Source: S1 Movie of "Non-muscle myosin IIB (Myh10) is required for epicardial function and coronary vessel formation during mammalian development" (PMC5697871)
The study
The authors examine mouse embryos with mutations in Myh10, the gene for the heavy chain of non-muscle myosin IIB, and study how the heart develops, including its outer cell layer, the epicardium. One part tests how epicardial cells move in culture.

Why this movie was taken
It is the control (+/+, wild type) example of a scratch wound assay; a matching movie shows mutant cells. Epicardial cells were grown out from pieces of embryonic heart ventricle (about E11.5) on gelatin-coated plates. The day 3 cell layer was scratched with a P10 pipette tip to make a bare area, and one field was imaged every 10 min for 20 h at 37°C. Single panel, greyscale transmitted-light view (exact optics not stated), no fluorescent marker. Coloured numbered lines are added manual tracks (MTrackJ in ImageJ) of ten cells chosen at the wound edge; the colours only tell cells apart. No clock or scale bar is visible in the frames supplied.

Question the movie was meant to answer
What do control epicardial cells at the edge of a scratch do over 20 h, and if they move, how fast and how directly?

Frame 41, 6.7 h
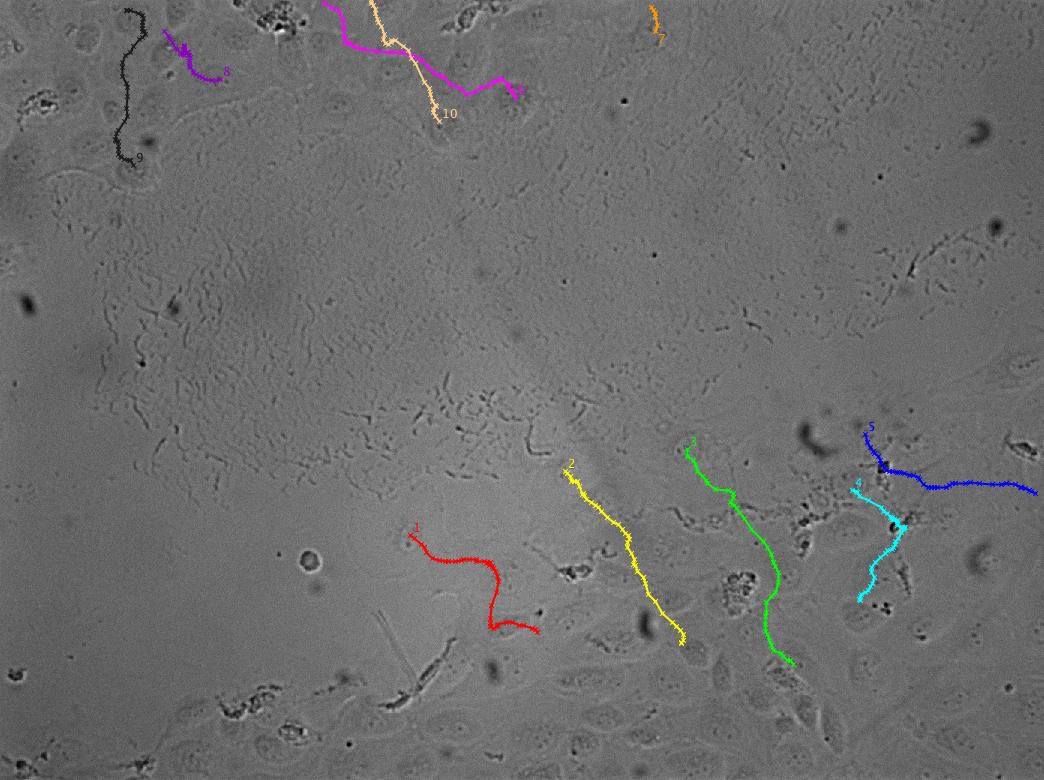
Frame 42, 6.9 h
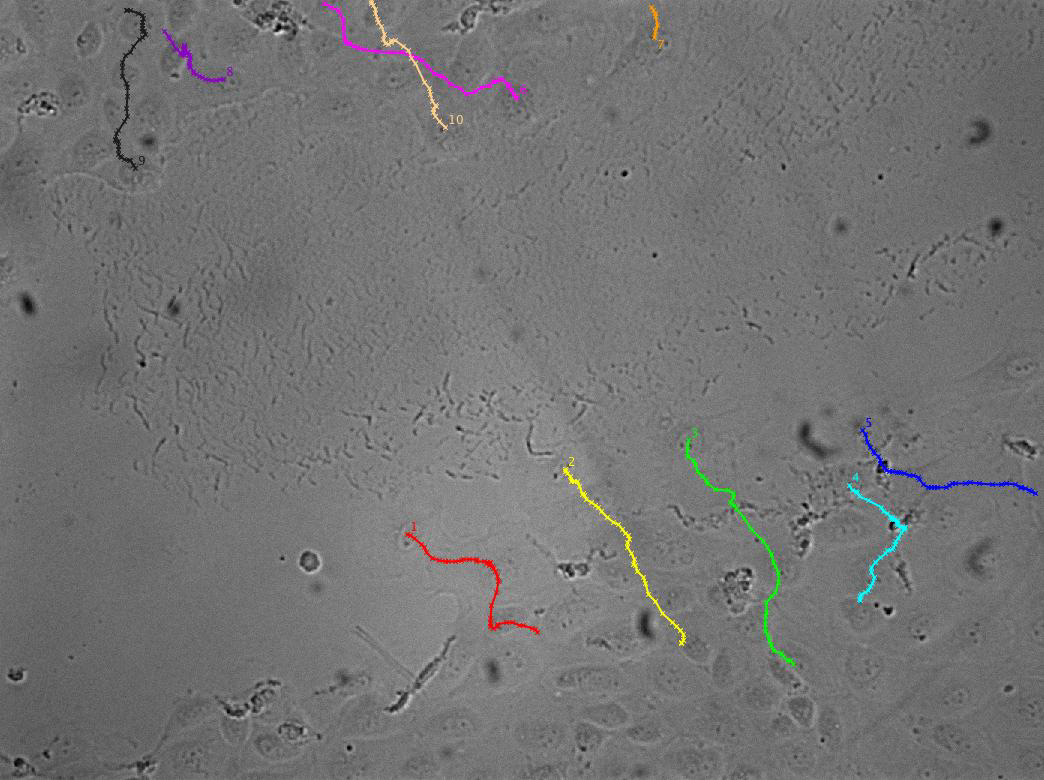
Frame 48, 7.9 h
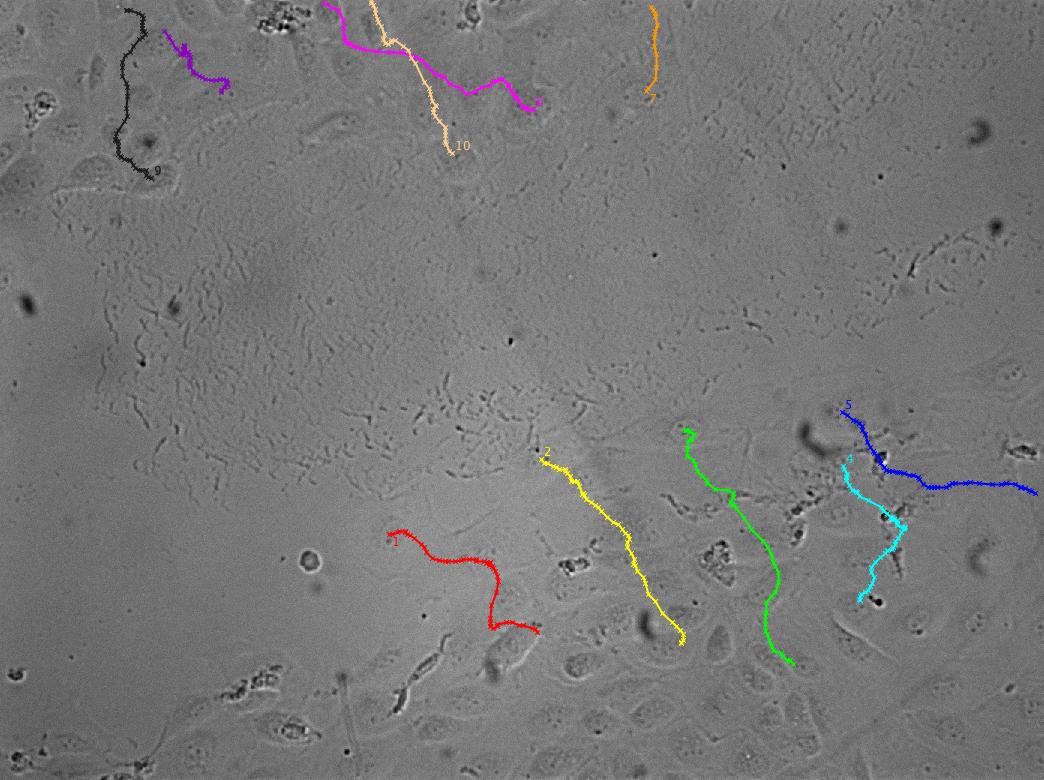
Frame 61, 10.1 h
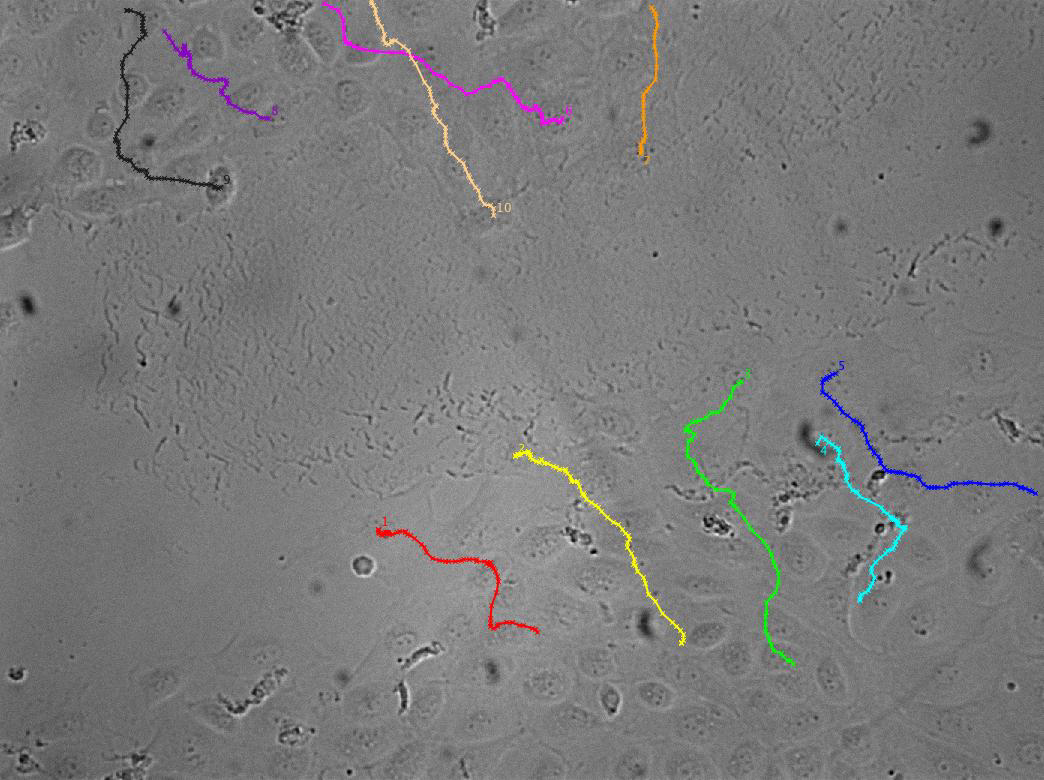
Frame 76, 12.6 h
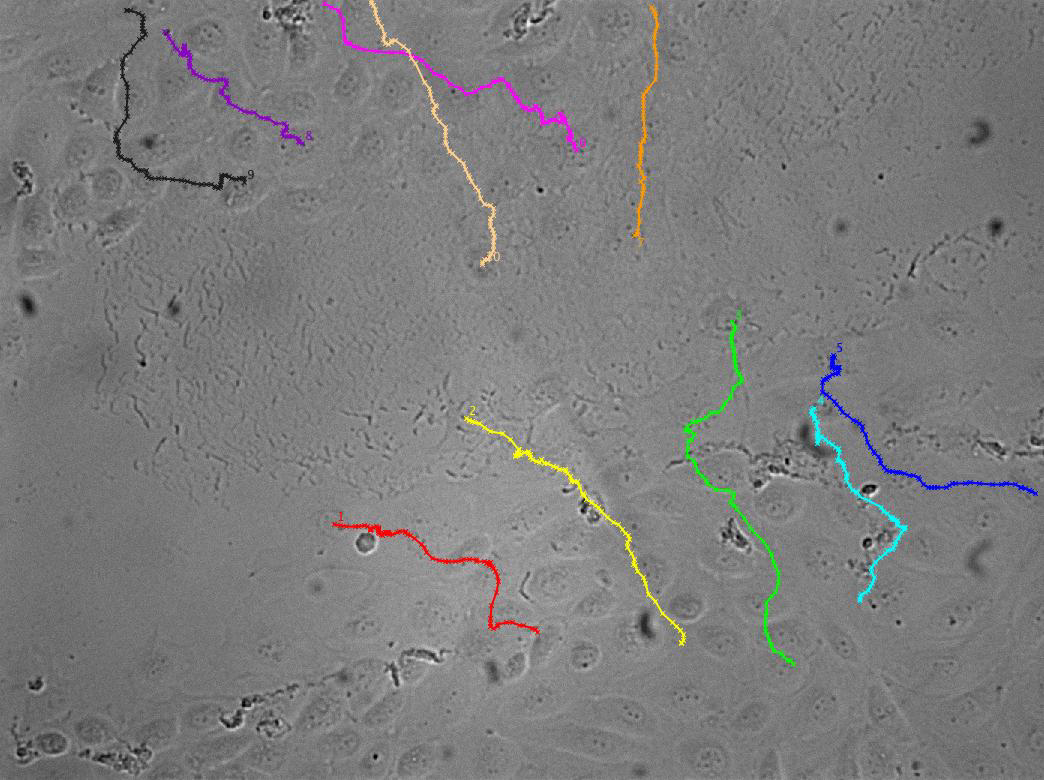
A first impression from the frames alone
A resting particle is drawn toward cell 1 while cell 1 itself hardly advances. Seen: the particle keeps its place for about 8.5 h, then between about 8.6 and 10.1 h shifts roughly a nuclear length or more toward cell 1, opposite to the cell's heading. It then stays nearly fixed as cell 1's track passes it around 12 to 13 h. Cell 1's nucleus was almost stalled during the shift. Known: flowing actin and integrin-linked adhesions in a lamella carry attached particles rearward. Inference: cell 1's low-contrast lamella had already reached well ahead of the nucleus and was pulling, so a stalled nuclear track need not mean an inactive front. If so, the particle is an accidental traction probe, in a process where myosin II matters. One particle only, and medium flow is not excluded.

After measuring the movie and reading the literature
Heart-surface cell reels in a resting particle
In one culture field, a cell-sized particle that had lain still for eight hours on the bare surface moved about 50 micrometres back toward a migrating heart-surface cell at about the time the cell's thin, barely visible front reached it, and one smaller particle nearby did the same three hours later.

What could not be shown comes first. No label reveals actin, membrane or force, so the mechanism is untested. The one other movie gave no repeat: of seven isolated particles followed in the Myh10 mutant, four did not move when cells crossed them and none clearly moved rearward. Arrival of the cell front was measured at one particle only.

When a cell crawls, the thin sheet at its front extends while its internal actin network slides back, and objects that stick to the sheet can be carried toward the nucleus. The first reader suspected this for one resting particle. The movement is real. The particle is cell-sized, about 19 um. It lay within 0.83 px of one spot from frame 4 to 49, then moved 57 px, about 50 um, toward cell 1 between frames 50 and 62, while fixed marks moved 1 px or less. Cell 1's tracked point advanced only about 8 px. Later the particle was not quite fixed, moving a further 31 px sideways.

Both refuting observations were sought. Other loose particles did not move with it: a dark dot 30 px further out stayed put throughout, which argues against medium flow. A margin was probably present: texture on the cell side rose before the motion by an amount reached at only 1 of 150 bare control sites, and maps show texture continuous with cell 1. The evidence is not complete: rings 30-60 px nearer the cell showed no sweeping rise, and the texture fell back after the particle left. The dot later moved about 44 px the same way from about frame 68, then apparently went forward again with the cell. A third particle could not be followed. So the count is two particles at one cell in one field.

Contact with cell 1's front is the likeliest cause. Retrograde flow fits the speeds, about 0.45 and 1 um/min, but the published range is wide; a folding margin or early engulfment could look similar. Carriage on a cell surface does not measure traction on the dish, and fibroblast bead transport depends only slightly on myosin II. The traction-probe claim is not supported and no genotype claim follows.

Rearward carriage of edge-bound objects is established; only the cell type and stray particles are new. The paper reports speed and persistence only. Fig 9C shows the particle before and after, and its drawn T10 edge lies about 60 um behind it and behind cell 1's tracked point, a useful caution that faint cell fronts can be missed when edges are drawn by eye.

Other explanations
1. Medium flow or convection, ~4%: P2, 30 px away, stayed still during P1's move and P3 during most of P2's. P1 is much larger than P2, so flow is not fully excluded.
2. Stage drift, focus or splice, <1%: fixed marks move 1 px or less; brightness jumps are at f24-25 and f40-41, not f51.
3. P1 is a live round cell crawling by itself, ~8%: it is cell-sized, but still for 8 h without visible protrusion, and P2, a small dot, also moved.
4. A retracting or folding margin, or a neighbour's ruffle, dragged it, ~20% (a contact mechanism other than retrograde flow): a thin margin lies beside P1 during the move and the texture falls back afterwards.
5. Start of engulfment of a dead cell, ~15% and compatible with the lead: P1 stays on or near cells to f120 with outline kept, so uptake is not shown.

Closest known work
Nearest, PMC5299216 (opened by keyword): beads put on the lamellipodial edge of Swiss 3T3 fibroblasts are carried toward the nucleus at 68 nm/s (~4 um/min), mainly by actin turnover and only slightly slowed by myosin II inhibition; it states as known that small objects bound near the cell edge travel toward the nucleus. Same: rearward carriage after edge contact. Differs: coated 1 um beads placed by optical trap. Its reference list already has a title reporting altered retrograde flow in myosin IIB knockout growth cones (Brown and Bridgman 2003, not opened).
What is left as new: only the setting, i.e. primary mouse epicardial cells moving stray particles, one of them cell-sized, n=2.
PMC2535565 (opened): flow of 0.5-7 um/min in the lamellipodium and 0.05-2.5 um/min in the lamellum.
PMC5691206 (opened): rim cells of a spreading monolayer clear and internalise microparticles from the substrate; no single-particle rearward paths in the passages read.
PMC13404738 (opened by keyword; preprint): epicardial gap closure; no particle transport in the passages read.
PMC2797395 (search abstract only): opposite roles of myosin IIA and IIB in lamellipodia.

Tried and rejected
Out-of-focus spot at (317,607) as fixed reference: template match failed (~0.3), so (342,669) and dish marks were used. Automatic static-particle survey: swamped by textured scratch marks in S1. Automatic direction test: no S1 candidates and identity swaps in S2; result unfavourable but not usable. Front-arrival measure at P2: the sector was dominated by fixed out-of-focus spots (values ~85-97 throughout), so P2's contact is untested by number. P3 after f76: identity uncertain. P2 after f71: tracker lost, read by eye.

